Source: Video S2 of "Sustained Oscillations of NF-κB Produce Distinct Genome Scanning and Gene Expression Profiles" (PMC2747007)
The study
The authors use mouse embryonic fibroblasts from knock-in mice in which the endogenous p65 gene is replaced by GFP-p65. They follow this NF-κB subunit by live imaging after adding the cytokine TNF-α, and combine this with mathematical modelling, photobleaching and gene expression assays.

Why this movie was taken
It shows one cell's images together with their measurement. Left panel: GFP-p65 fluorescence in greyscale (brighter means more p65; the signal is dim because expression is at the endogenous level). The cell followed is the one on the left in the first frame. Right panel: its nuclear p65 level against time in hours; the vertical axis is unlabelled but is probably mean nuclear divided by mean whole-cell intensity, so 1 means equal. The methods give one image every 5 min on a confocal with a 63x objective, with TNF-α added at the second time point. The dose for this cell is not stated (10 ng/ml in related experiments). No scale bar.

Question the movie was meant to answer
How does the amount of p65 in the nucleus of a single cell change over the hours after TNF-α?

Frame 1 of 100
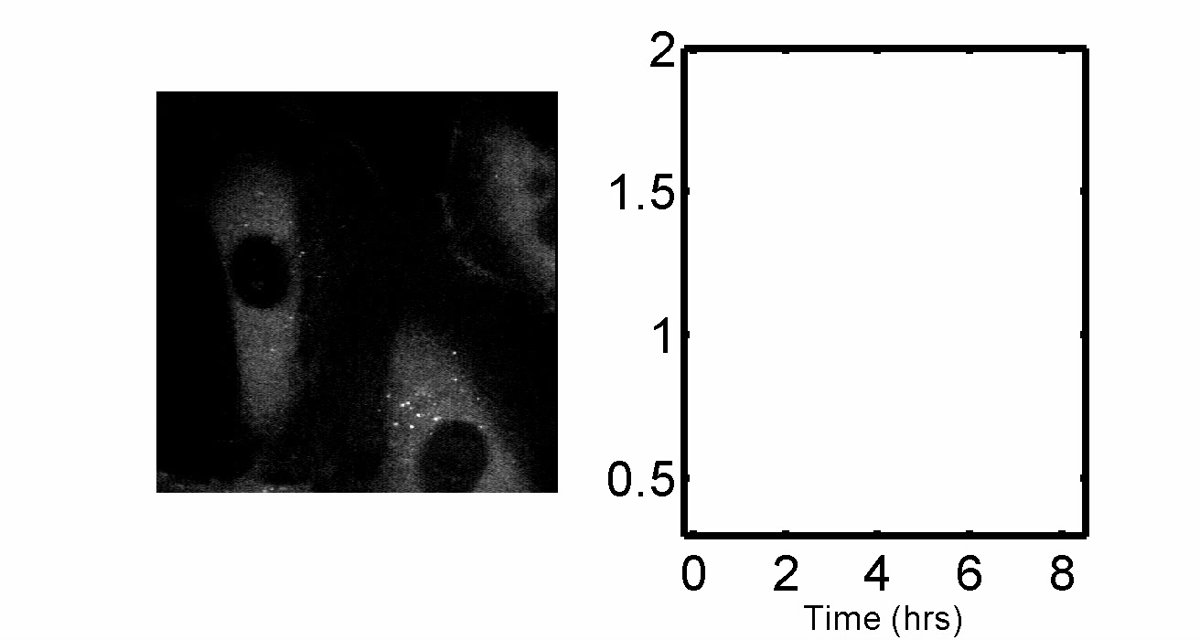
These fibroblasts are at rest, before TNF-α, with their NF-κB held in the cytoplasm. GFP-p65 fills the body of the tracked spindle-shaped cell, while its oval nucleus is nearly as dark as the space outside the cell. Two neighbours show the same exclusion, though the nucleus of the lower one is less dark, either because it holds a little more p65 or because out-of-focus cytoplasm adds light. The sparse bright puncta, most numerous in that neighbour, are probably autofluorescent vesicles rather than p65 assemblies.

From other work, p65, usually paired with p50, is bound at rest by IκB proteins. They mask its nuclear localisation signal, and IκBα also carries it back out, so the dark nucleus reflects export outpacing import rather than a fixed anchor. TNF-α binding to its receptor activates IKK, which marks IκB for proteasomal destruction and frees p65 to enter the nucleus and switch on genes. Those genes include its own inhibitors, IκBα and A20, closing a delayed negative feedback loop.

The experiment asks how that loop plays out in one cell: a single pulse, a sustained plateau or repeated rounds of entry and exit. Because GFP-p65 replaces the endogenous protein, extra p65 should not distort the balance with IκB. The trace is still empty.

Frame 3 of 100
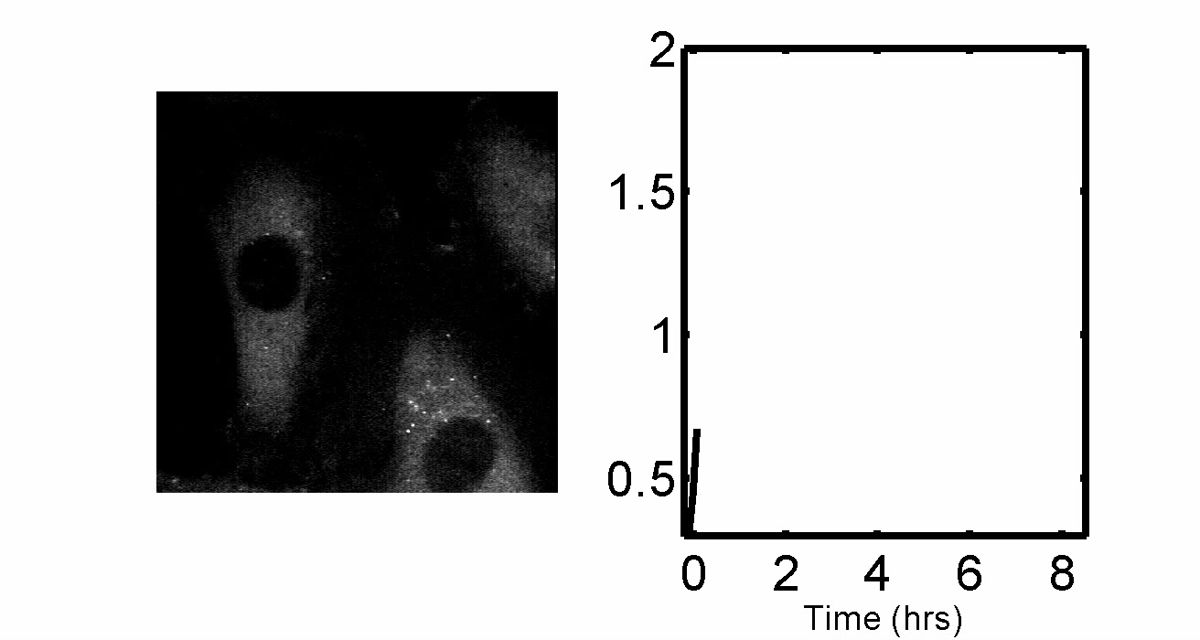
The tracked cell is now about 5 min past TNF-α addition, and its p65 is still almost entirely cytoplasmic: the nucleus is as dark as at rest, and the lower neighbour's nearly so. A lag fits what is known of the pathway, since the receptor must activate IKK and the proteasome must destroy enough IκB before import can outpace export.

The trace is already rising, from about 0.3 to 0.65, which this dark nucleus does not match. Its first segment also ends near time zero, before TNF-α could act. The plot may run slightly ahead of the images, or early points may be smoothed, so I would not time the onset of entry from it yet.

The upper neighbour has probably already begun to import p65. At rest it showed two dark compartments, a small round one and a larger one at the field edge, probably two nuclei or two lobes of one. Both filled within this interval, the small one to the cytoplasmic level, while the cytoplasm dimmed slightly. A change of focus could also hide a dark nucleus, but early entry is the simpler reading.

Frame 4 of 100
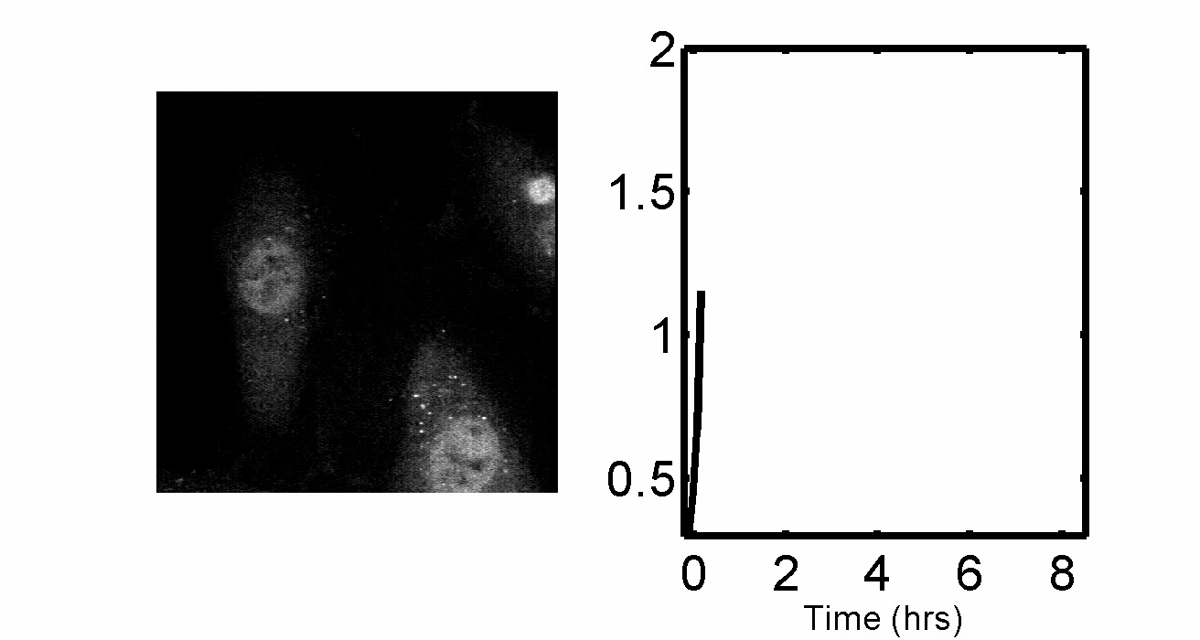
The tracked cell has now moved much of its p65 into the nucleus within a single 5 min interval, by about 10 min after TNF-α. The nucleus has gone from darkest to brightest part of the cell while the cytoplasm dimmed and the cell's total signal stayed about level, so existing protein has relocated; new synthesis would not drain the cytoplasm. Probably enough IκB has now been destroyed that import far outpaces export, giving a switch-like onset after the lag.

Inside the nucleus, p65 is uneven, leaving darker patches that are probably nucleoli. The lower neighbour's nucleus fills in the same interval, as expected for a shared stimulus. Both of the upper neighbour's compartments are now bright, in the places that were dark at rest. That supports their being nuclear and that cell having started to import about one frame before the others.

The trace passes 1, to about 1.15, agreeing with the reversal. It rose before the nucleus filled and now looks modest for this contrast, which favours smoothing over a plot running ahead.

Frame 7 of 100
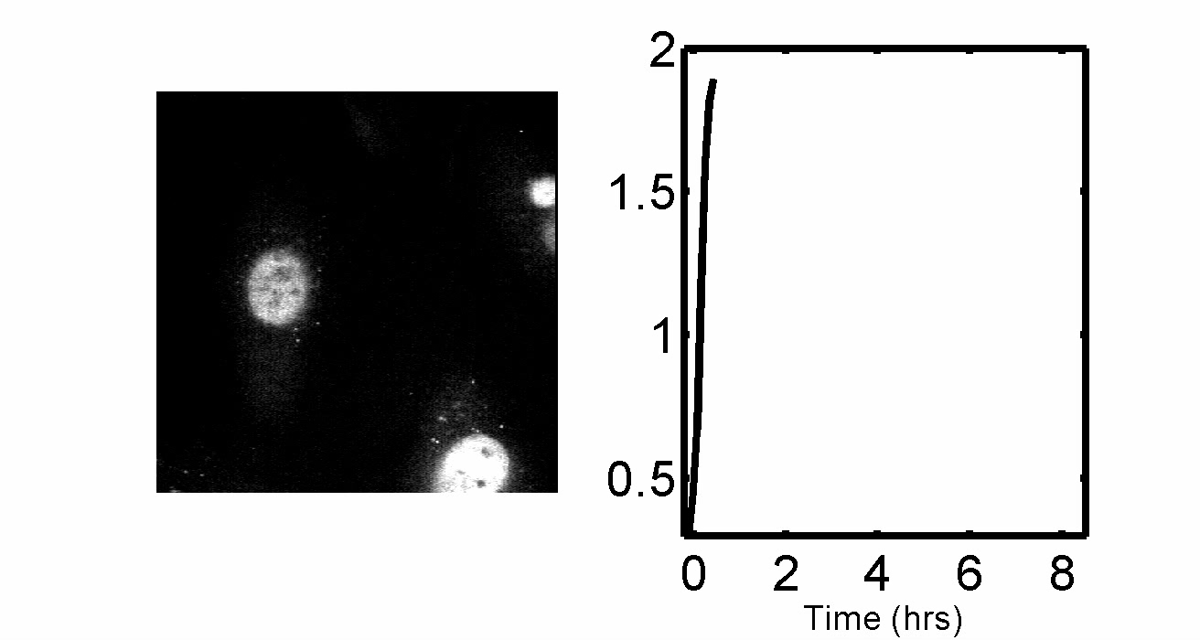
The tracked cell has now emptied most of its cytoplasmic p65 into the nucleus, about 25 min after TNF-α, and net entry is slowing. The trace climbs from 1.15 to about 1.6, 1.8 and then 1.9, so each 5 min step is smaller than the last. Cytoplasmic p65 drops mainly in the first of these steps and then lingers as a faint haze, suggesting that import is running short of freed p65. Newly made IκBα might also be starting to restore export, but nothing here shows p65 leaving. The measure itself may flatten too: a nuclear to whole-cell ratio has a ceiling once the cytoplasm is nearly empty.

The dark patches persist in the filled nuclei, sharpest in the lower neighbour, which supports nucleoli that p65 largely avoids. That neighbour's nucleus becomes the brightest, probably because the cell holds more p65. The upper neighbour's compact body brightens alongside the others, strengthening its reading as nuclear.

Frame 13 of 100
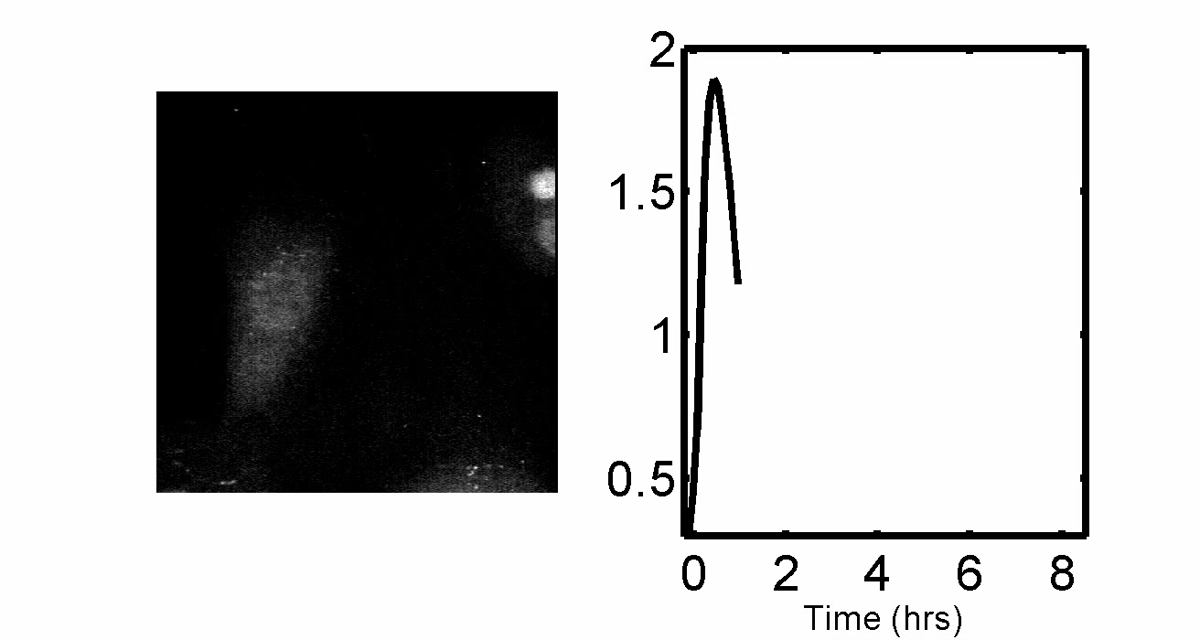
The tracked cell is now sending its p65 back out of the nucleus, so this first entry is a pulse rather than a plateau. After peaking near 1.9 about half an hour after TNF-α, the trace falls to about 1.2 by one hour, gently at first and then faster. The nucleus dims as the cytoplasm refills until the two nearly match, which neither photobleaching nor p65 degradation alone would produce.

Probably p65 has induced new IκBα, which enters the nucleus, strips p65 from DNA and carries it out. The delay fits the time needed to transcribe and translate the inhibitor, and the steepening fits its build-up, though IκBα is not seen here. A20 may help by damping IKK.

The lower neighbour's nucleus also dims, but it slides out of view, so its export is uncertain. The upper neighbour's nuclear compartments both stay bright, the small one several times brighter than its cytoplasm. That cell started importing slightly earlier yet is holding p65 longer, so a shared stimulus does not fix the duration of the pulse.

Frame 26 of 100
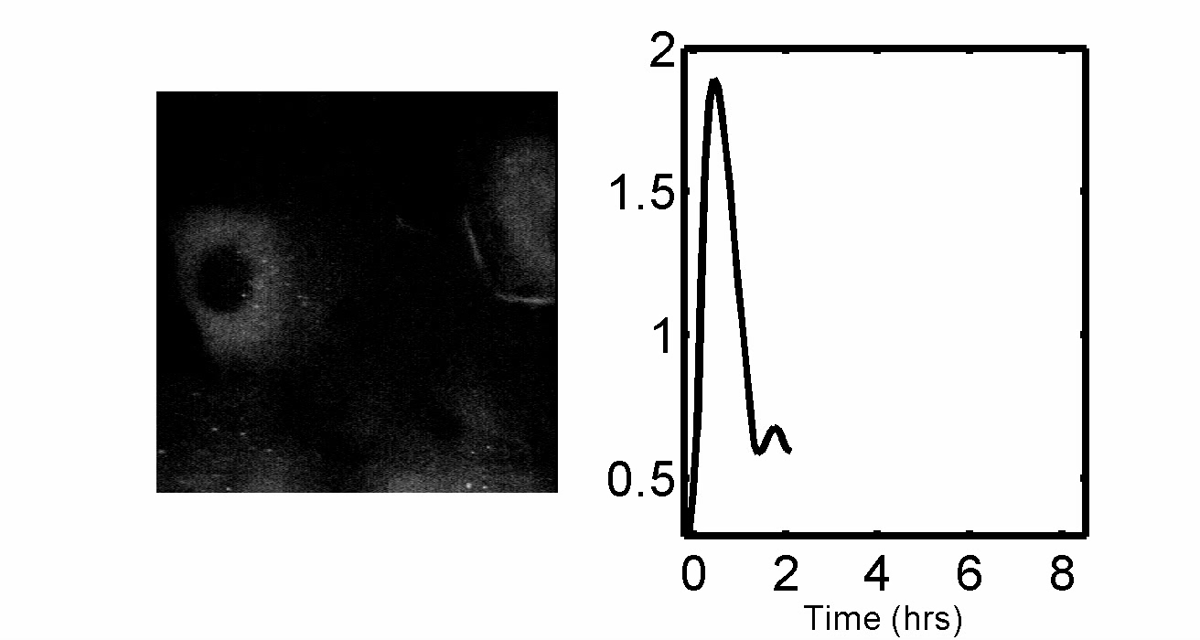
The tracked cell has now completed its first pulse, exporting p65 until the nucleus is again the darkest part of the cell. The nucleus matches the cytoplasm at about 1 h 10 min and is clearly dark ten minutes later, while the trace falls steeply past 1 and levels off near 0.6 by about 1.4 h. Newly made IκBα has probably accumulated enough to recapture most of the p65.

The trough stays above the starting 0.3, although the nucleus looks almost as dark as at rest. Continuing TNF-α may keep some IKK active and a little p65 cycling through, but out-of-focus cytoplasm from this now rounder cell could raise the reading too. The small bump to about 0.67 has no visible counterpart in the nucleus, so I would not call it a second entry.

The upper neighbour exports too, but later. Its small nuclear compartment dims steadily while the cytoplasm around it brightens, and the two match at about 1.9 h, some 50 min after the tracked cell passed the same point. Its first pulse therefore lasted nearly twice as long.

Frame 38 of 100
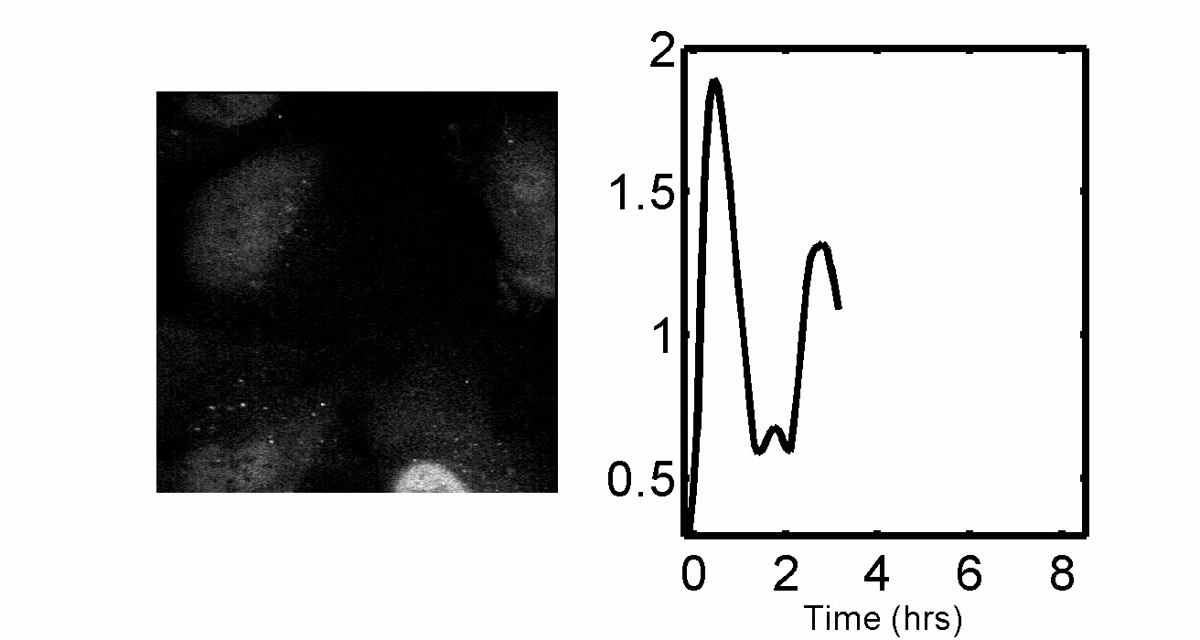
The tracked cell is now in a second round of p65 entry, with TNF-α presumably still present: after the trough, the nucleus turns from the darkest to the brightest part of the cell within about 20 min. The trace climbs from 0.6 at about 2.1 h to roughly 1.3 by 2.7 h, then falls to 1.1 as nucleus and cytoplasm become hard to tell apart. The peaks are a little over 2 h apart.

Probably IκBα synthesis waned once p65 left the nucleus, letting persistent IKK activity destroy the inhibitor and free p65 again. Net exit then probably reflects another round of IκBα production. The second peak is lower, and more p65 visibly stays in the cytoplasm; A20 damping IKK or leftover IκB could explain this, though changes in cell shape and focus affect the measured height.

A very bright nucleus enters at the lower edge, perhaps the lower neighbour's. The upper neighbour now repeats the cycle as well: its small nuclear compartment becomes a dark disc by about 2.6 h, then refills past its cytoplasm at about 2.9 h, roughly half an hour behind the tracked cell.

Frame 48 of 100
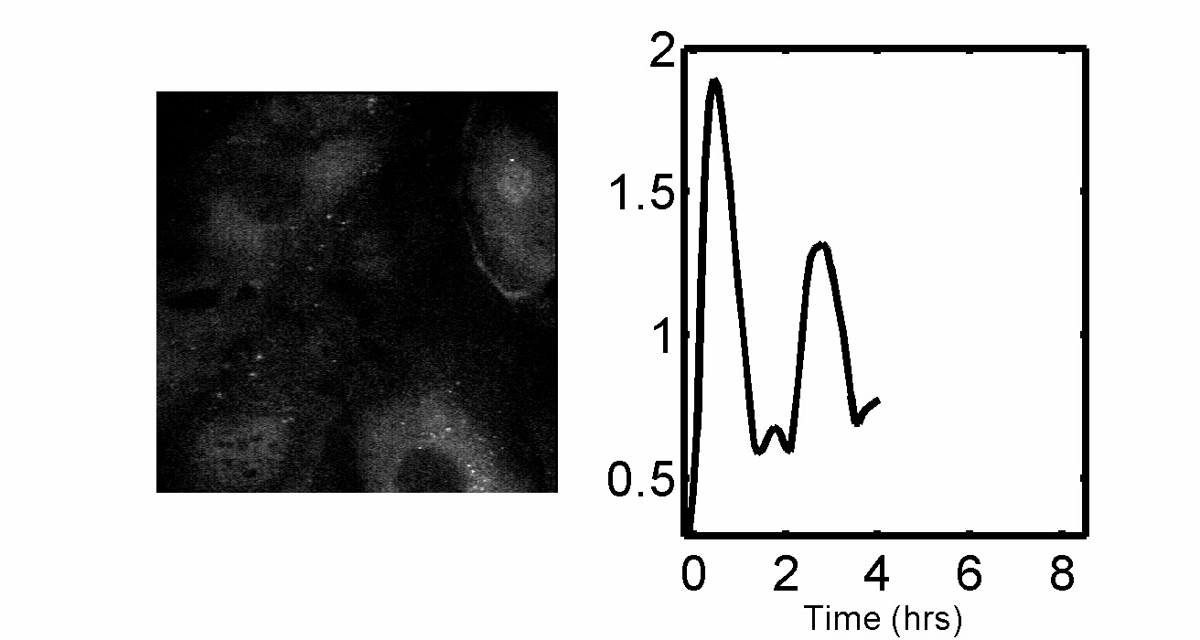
The tracked cell has now finished its second round of export, so its NF-κB has made two complete trips through the nucleus. The nucleus goes from matching the cytoplasm to a sharply dark oval within about 25 min, while the trace drops from 1.1 to 0.7 by about 3.6 h. That is probably a fresh wave of IκBα recapturing p65.

The trace then creeps up to about 0.77 at 4 h, but I see no clear refilling of the nucleus. The cytoplasm fades and becomes patchy as the cell apparently spreads or leaves focus, which could raise the ratio without import, so a third entry is not established.

The cell with the very bright nucleus repeats the export: its nucleus dims as its cytoplasm brightens, passing through equality about 25 min after the tracked cell and ending clearly dark. The upper neighbour does the opposite, gaining and then holding nuclear p65 while the tracked cell clears its own. Another nucleus, beside the exporting lower cell, stays brighter than its surroundings with its probable nucleoli visible. These cells share TNF-α, yet their p65 cycles are out of phase, as expected if each cell's feedback runs on its own timing.

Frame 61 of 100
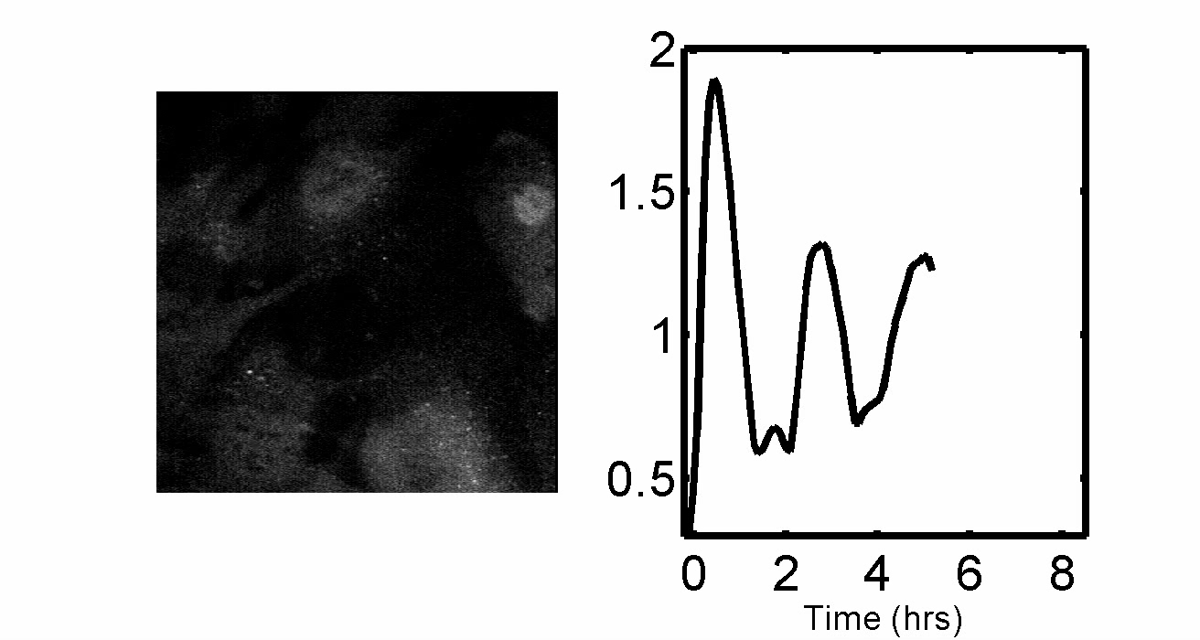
The tracked cell has now sent its p65 into the nucleus a third time, confirming the entry I left open; the earlier creep may have been its start. An oval nucleus with dark probable nucleoli emerges from the hazy cell between about 4.4 and 4.7 h, though sharper focus helps it stand out. The trace speeds up after 4 h, slows past 1.2 and turns over near 1.27 at 5 h. As the nucleus dims slightly, export may be starting.

The peaks remain a little over 2 h apart, and this one nearly matches the second at 1.3. The loop therefore lost most amplitude after the first, synchronised burst; persistent IKK activity and repeated IκBα resynthesis probably sustain the later rounds.

The cell at the lower edge has begun to refill its dark nucleus, starting roughly 40 min after the tracked cell and not yet past its cytoplasm, so it cycles too, but later. The nucleus beside it shows no clear cycle, only a slow loss of contrast. The upper neighbour has kept p65 in its small nuclear compartment since about 3 h and now holds about twice the cytoplasmic level there, so it is in a long second phase rather than a new entry.

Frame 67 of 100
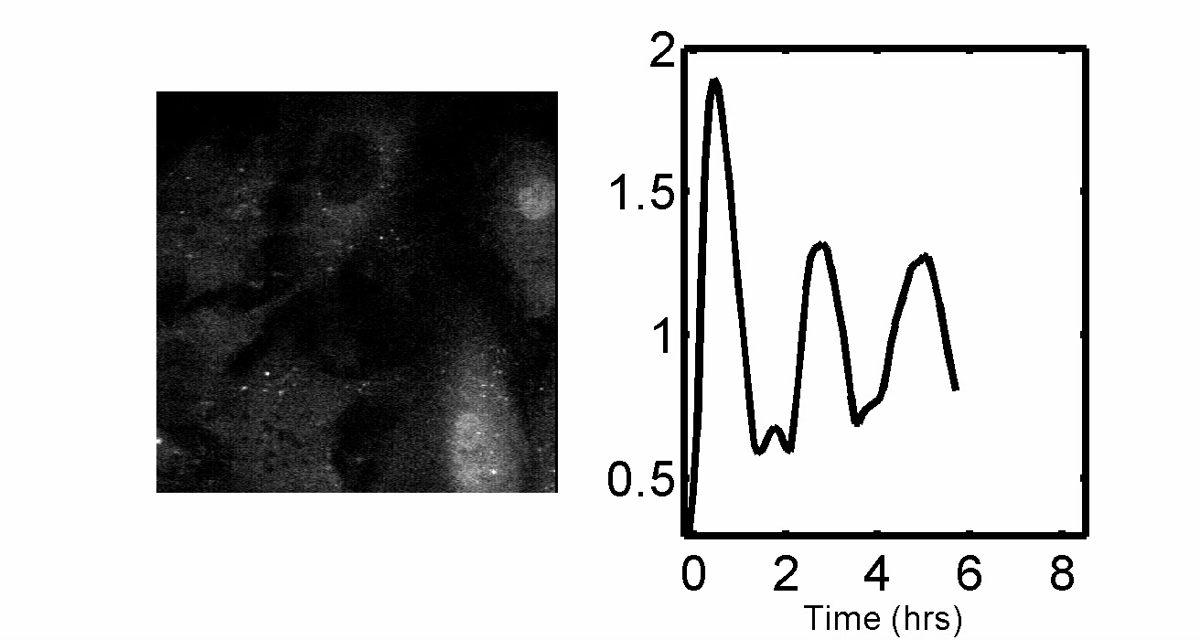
The tracked cell is now exporting its third load of p65, confirming the turnover suspected at the last peak. Over about 30 min its nucleus dims, blends into the cytoplasm as the trace crosses 1, and re-emerges as a dark oval. That reversal of contrast needs net exit from the nucleus; bleaching or a focus change alone would not readily produce it. The trace drops from about 1.23 to 0.8 at a fairly even rate, much like the second exit, so the export arm of the loop has not obviously slowed. Probably each entry still induces enough new IκBα to recapture p65, even though peaks after the first are smaller.

The cell at the lower edge is still filling its nucleus while the tracked cell clears its own, supporting unsynchronised cycles. Its nucleus overtakes the cytoplasm about 50 min after the tracked cell did and roughly doubles in brightness. The cell also narrows, and the added thickness brightens the cytoplasm a little, but too little to explain the nuclear gain. The upper neighbour's small nuclear compartment remains bright, with no export evident there.

